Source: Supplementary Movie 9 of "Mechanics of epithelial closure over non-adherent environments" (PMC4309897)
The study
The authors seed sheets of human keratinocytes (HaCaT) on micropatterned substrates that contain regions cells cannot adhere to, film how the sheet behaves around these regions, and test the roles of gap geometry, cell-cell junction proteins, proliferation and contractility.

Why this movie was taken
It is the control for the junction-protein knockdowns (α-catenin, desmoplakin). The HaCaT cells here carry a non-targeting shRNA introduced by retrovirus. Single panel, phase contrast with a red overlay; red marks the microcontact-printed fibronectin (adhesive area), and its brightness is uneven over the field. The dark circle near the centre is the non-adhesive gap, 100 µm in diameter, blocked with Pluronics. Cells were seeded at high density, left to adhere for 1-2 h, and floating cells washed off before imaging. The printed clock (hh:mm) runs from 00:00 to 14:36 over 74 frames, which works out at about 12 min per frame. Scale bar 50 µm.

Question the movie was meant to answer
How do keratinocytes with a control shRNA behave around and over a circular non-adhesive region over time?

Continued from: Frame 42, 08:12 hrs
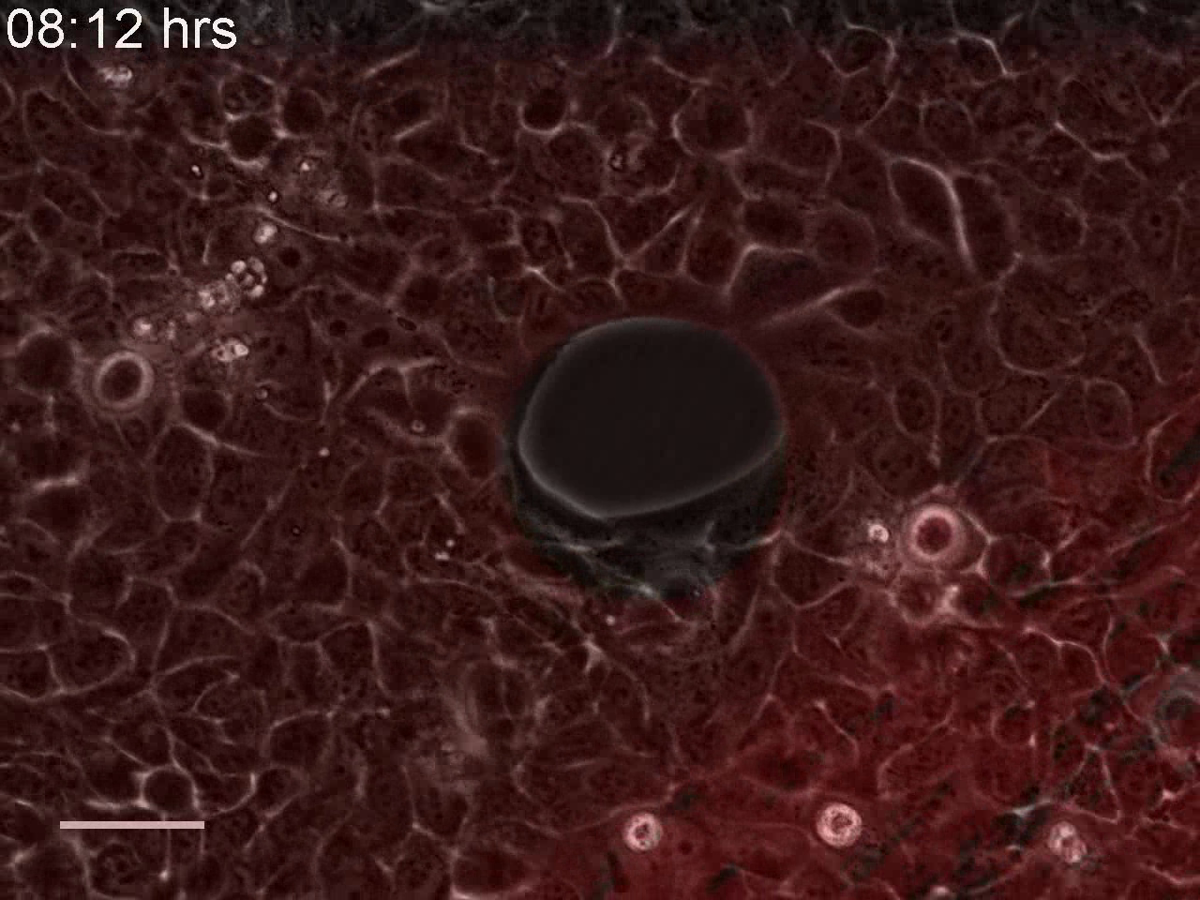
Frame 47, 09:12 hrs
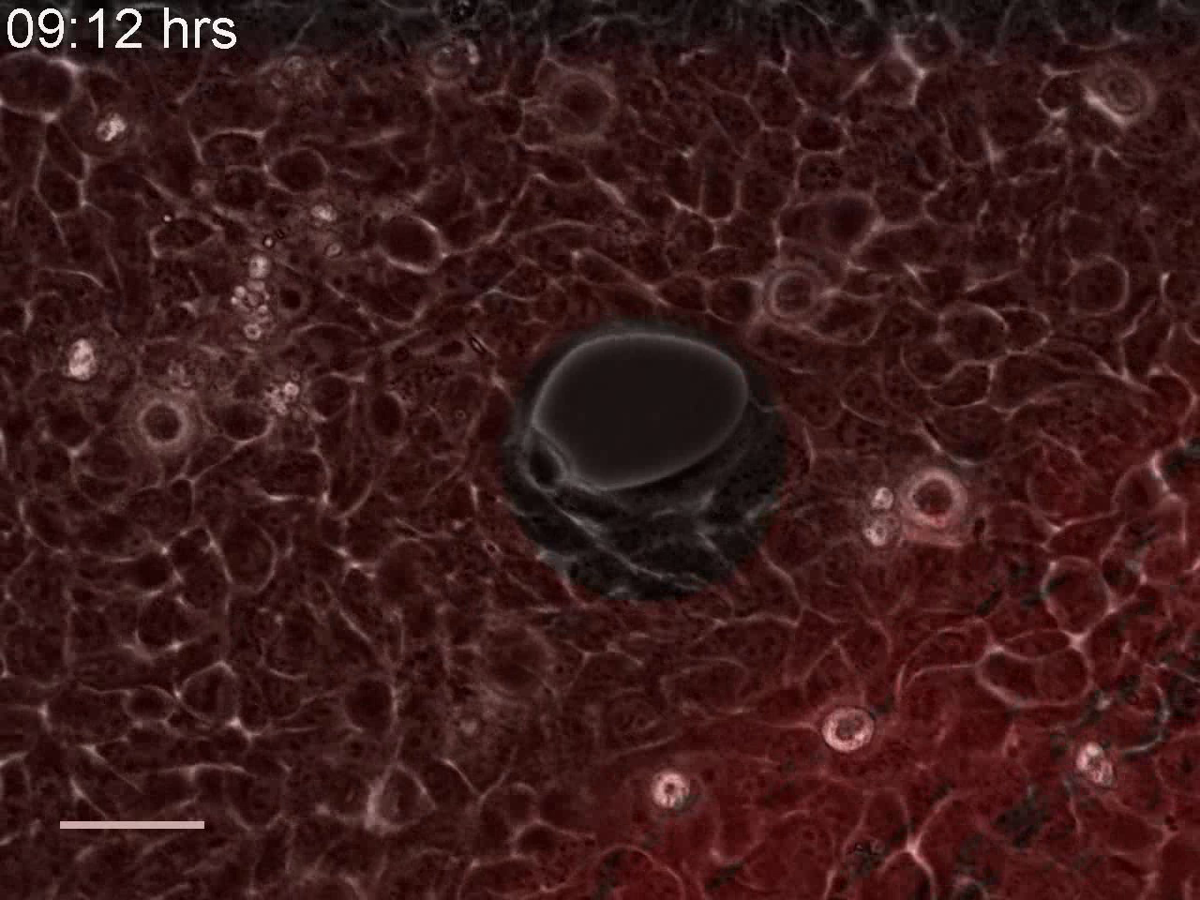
The sheet is now covering the Pluronics faster and from more sides: the uncovered area falls by roughly 40% in this hour. The lower edge moves inward about 10 µm and the right edge about 12 µm, while the top, nearly still before, gains about 6 µm and the upper left gains least. With the whole edge now smooth and contracting, actomyosin tension along it becomes more plausible, so my argument against a purse-string is weaker, though advance remains uneven.

A cell on the free edge of the lower-left sheet, over the Pluronics, rounds from 08:24, shows two bodies at 08:48, then flattens to a small oval outline. It probably divided, which would mean that mitosis can proceed without direct footing on fibronectin while junctions hold the sheet together. Other work found that keratinocyte sheets lifted off their substrate contract, keep junctional actin and stay viable [PMC3203941], which makes such suspended cells plausible.

Round cells below and right of the gap drift upward 12-33 µm, and one on the left moves down and inward, suggesting that sheet flow partly feeds the advance. A cell above the right rim rounds by 09:00, perhaps for mitosis.

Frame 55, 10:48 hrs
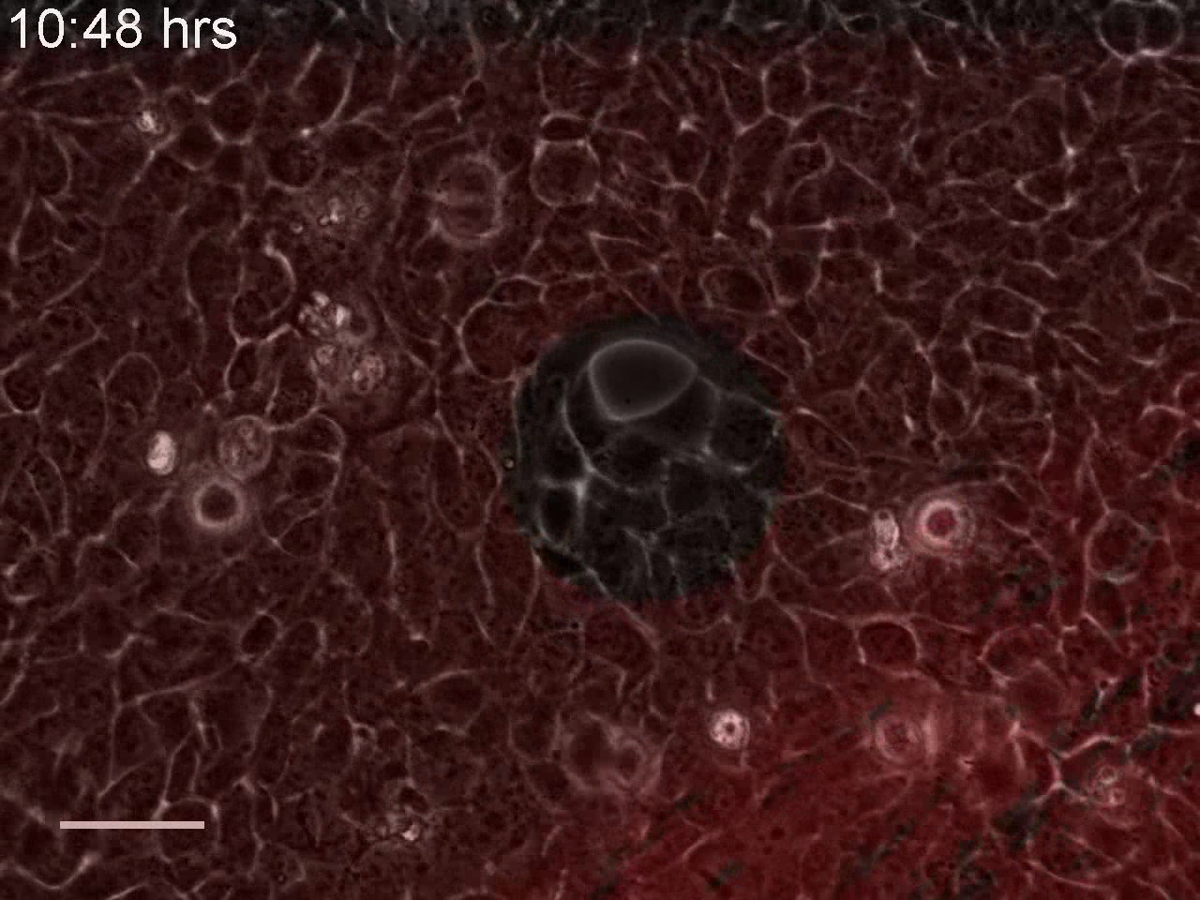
The sheet has nearly roofed over the Pluronics: the opening shrinks by roughly three-quarters, to about 37 by 28 µm. The lower edge surges mainly before 10:00, then the sides draw in, each ending 18-20 µm further; the top hardly moves, leaving the opening off-centre. The edge becomes a lens with corners, then rounds. A contractile cable could pull it round, but the stalled top means it cannot be pulling in evenly.

Behind it, the stretched strands become a network of polygonal cells with bright, fairly straight borders. Within this network, a cell over the Pluronics rounds by 10:24 with a dark bar across its middle, like a metaphase plate; the bar is gone at 10:36, and by 10:48 a border separates two cells. It probably divided while suspended, so division adds cells to the roof itself.

Below the gap, a round cell on fibronectin becomes two adjoining bodies by 10:48, probably dividing. Left of the gap, the persistent round cell moves about 35 µm down and inward. Below it, loose cells come nearer until about 09:36, then move back outward by roughly 18 µm, and the layer there shifts the same way, yet the hole keeps shrinking. Late closure therefore probably depends less on inflow from below than on spreading or edge tension in the suspended cells.

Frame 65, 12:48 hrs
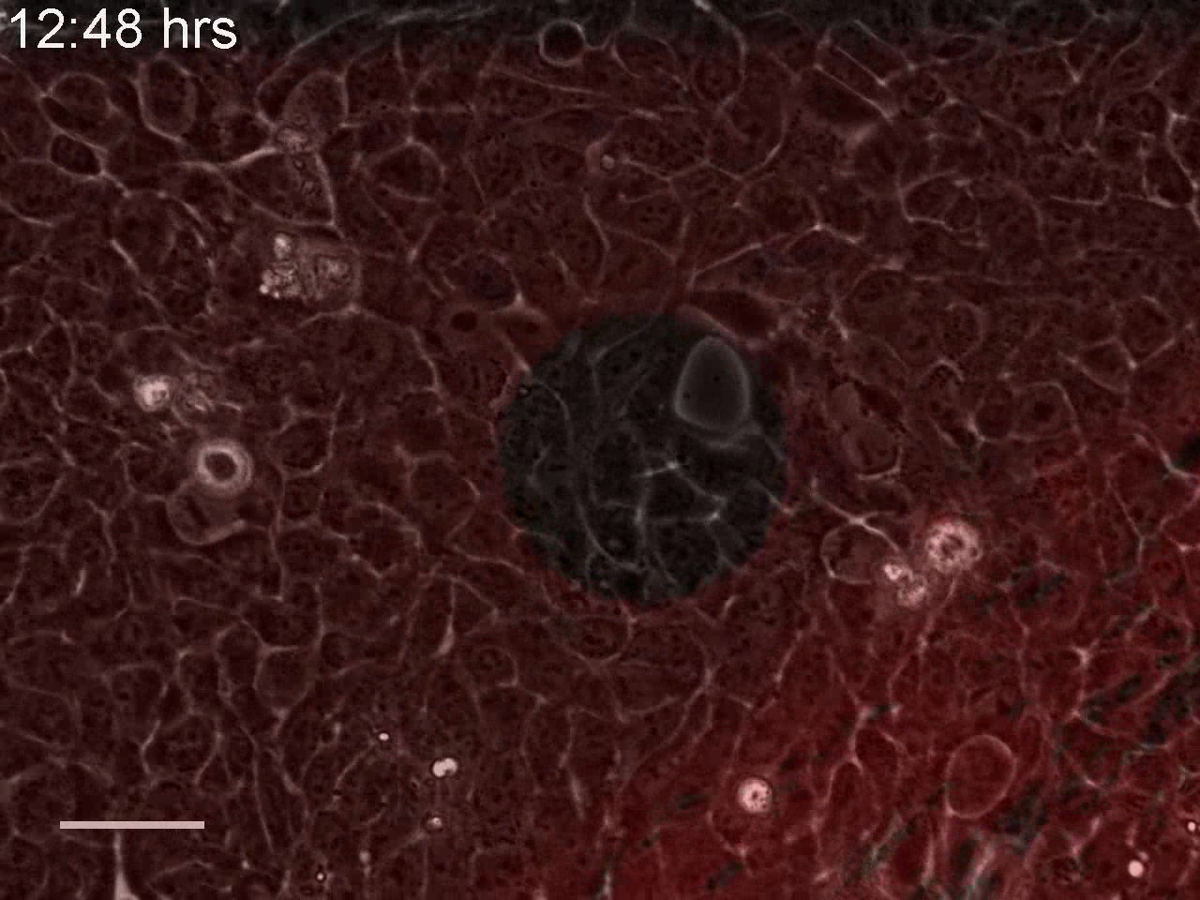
The sheet nearly closes its roof over the Pluronics, then partly gives way. The opening shrinks to roughly 17 by 25 µm by 11:48, springs open to about 32 by 40 µm by 12:24 near the upper right rim, and recontracts to about 26 by 32 µm. The reopening follows one border cell. Between the hole and the upper right rim, a flat cell draws back from 12:00, rounds up by 12:24 at the fibronectin boundary, then flattens again by 12:48. It was probably entering mitosis, though partial detachment would look similar, and no clear daughters are seen. In Drosophila epithelium, mitotic rounding lowers E-cadherin [PMC7132200]; a similar weakening here, with tension in neighbours pulling on the edge, could explain the sudden gap.

The retreat is local rather than general. Loose cells right of the gap, which had been moving inward, move outward about 15 µm after 11:48, but those on the left mainly slide upward along the rim. A slit-like dark break appears in the layer right of the gap around 11:48, which also fits tension there.

The suspended network stays continuous elsewhere, and the edge stays smooth as it recontracts, consistent with actomyosin tension. Left of the gap, a rounded cell becomes two bodies by 12:24, probably dividing. The persistent round cell on the right turns blebbed by 12:48, probably dying.

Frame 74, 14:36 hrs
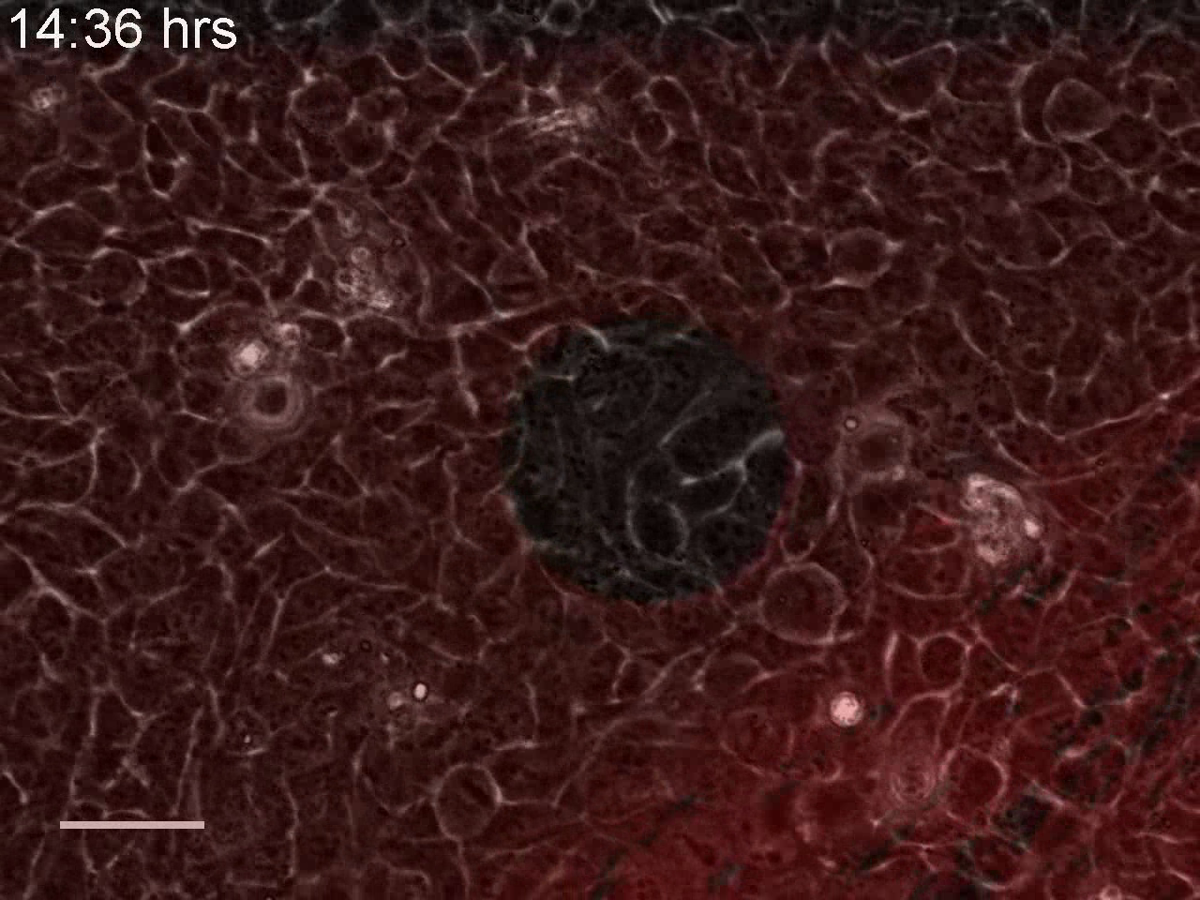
The control sheet finishes its roof over the Pluronics. The reopened hole shrinks steadily to about 10 by 17 µm by 13:36 and has sealed by 14:00, with cell borders then spanning the whole circle through 14:36. The earlier springing open was therefore a setback these cells could recover from. The hole narrows with a smooth margin against the upper right rim, which fits edge actomyosin tension closing a gap that one side barely advances into.

Beside the closing hole, another suspended cell rounds by 13:12 and shows two parallel dark bars at 13:24, like separating chromosomes. Bright constrictions from opposite sides meet across it at 13:36, probably its cleavage furrow, and its round outline is gone by 13:48. The roof thus probably divides and seals at the same time, and longer, curved borders appear as tension redistributes through the junctions.

Loose cells left of and below the gap move mostly upward by roughly 25-45 µm, while those on the right also move outward, so sheet flow is not simply inward. The slit right of the gap is largely gone by 14:24; the cell next to it rounds between 13:48 and 14:12 and becomes two bodies by 14:24, probably a division that helps refill the space. A cell by the lower right rim rounds from 14:00, perhaps for mitosis. The blebbed cell merges into a granular mass, supporting death.

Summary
HaCaT keratinocytes crawl on fibronectin through integrins, while their junctions join them into a sheet that can pull as a unit. For just over three hours the sheet lined the Pluronics circle without lasting gain. Late arrivals spread into the layer, many cells probably divided, some died, and bulges over the rim retracted. From about 03:24 a thin shelf grew along the lower margin, reached 6-7 µm by 04:24 and nearly stalled. After 05:24 it advanced steadily, to about 15 µm at 06:12 and 31 µm at 08:12, while the top and left barely moved. By 09:12 all sides were advancing unevenly, and by 10:48 the opening was about 37 by 28 µm, with polygonal cells behind it, some of them dividing. It shrank to about 17 by 25 µm at 11:48, sprang open by 12:24 as a border cell rounded up, recontracted, and sealed by 14:00, staying closed to 14:36. Crowding and sheet flow may have started the bridge, and actomyosin tension along its smooth edge probably helped close it. Neither force nor junction proteins were imaged.

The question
Control-shRNA keratinocytes first stop at the circular gap, then cover it completely as a continuous sheet. For this one gap, the movie answers clearly: the margin is still pinned at 03:00, a small lower overhang is present at 04:24 and a smooth one-sided bridge at 08:12, the opening is small at 10:48, it has reopened at 12:24, and cell borders span the circle from 14:00 to 14:36. The mechanism is answered only partly. Phase contrast does not show whether the cells hang from their junctions or have found weak footing, perhaps on matrix they deposited. The need for α-catenin or desmoplakin can be judged only against the knockdown movies, with replicates. In the study's α-catenin knockdown movie, thin strands cross the circle but it is still open at 40 hours; that layer also looks sparser, so density needs matching.

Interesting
First, bridging began after a delay of over three hours, paused, and came from one side, the side nearer the brighter fibronectin. The study's movie of unmodified HaCaT cells also shows a late, one-sided start, on more even fibronectin, so brightness is probably not required. The sheet may need a threshold of local crowding or junction maturity; varying seeding density and fibronectin, while tracking nuclei and E-cadherin, would test it.

Second, the nearly closed hole sprang open between 11:48 and 12:24, as a cell between the hole and the fibronectin drew back and rounded up, then healed. Mitotic rounding may have loosened one anchor of a bridge under tension. The reopening and rounding are clear, but mitosis, tension and the causal link are inferred. In the study's laser-cutting movie, a cut bridge retreats to the rim, which supports tension; a histone reporter with live myosin and E-cadherin imaging would test the link.

Third, three cells over the gap probably divided, around 08:48, 10:36 and 13:36, the last two with dark bars resembling chromosome plates. Mitosis may therefore not need underlying fibronectin. A histone reporter would confirm this, and comparing division orientation and duration on and off fibronectin would show whether support matters.

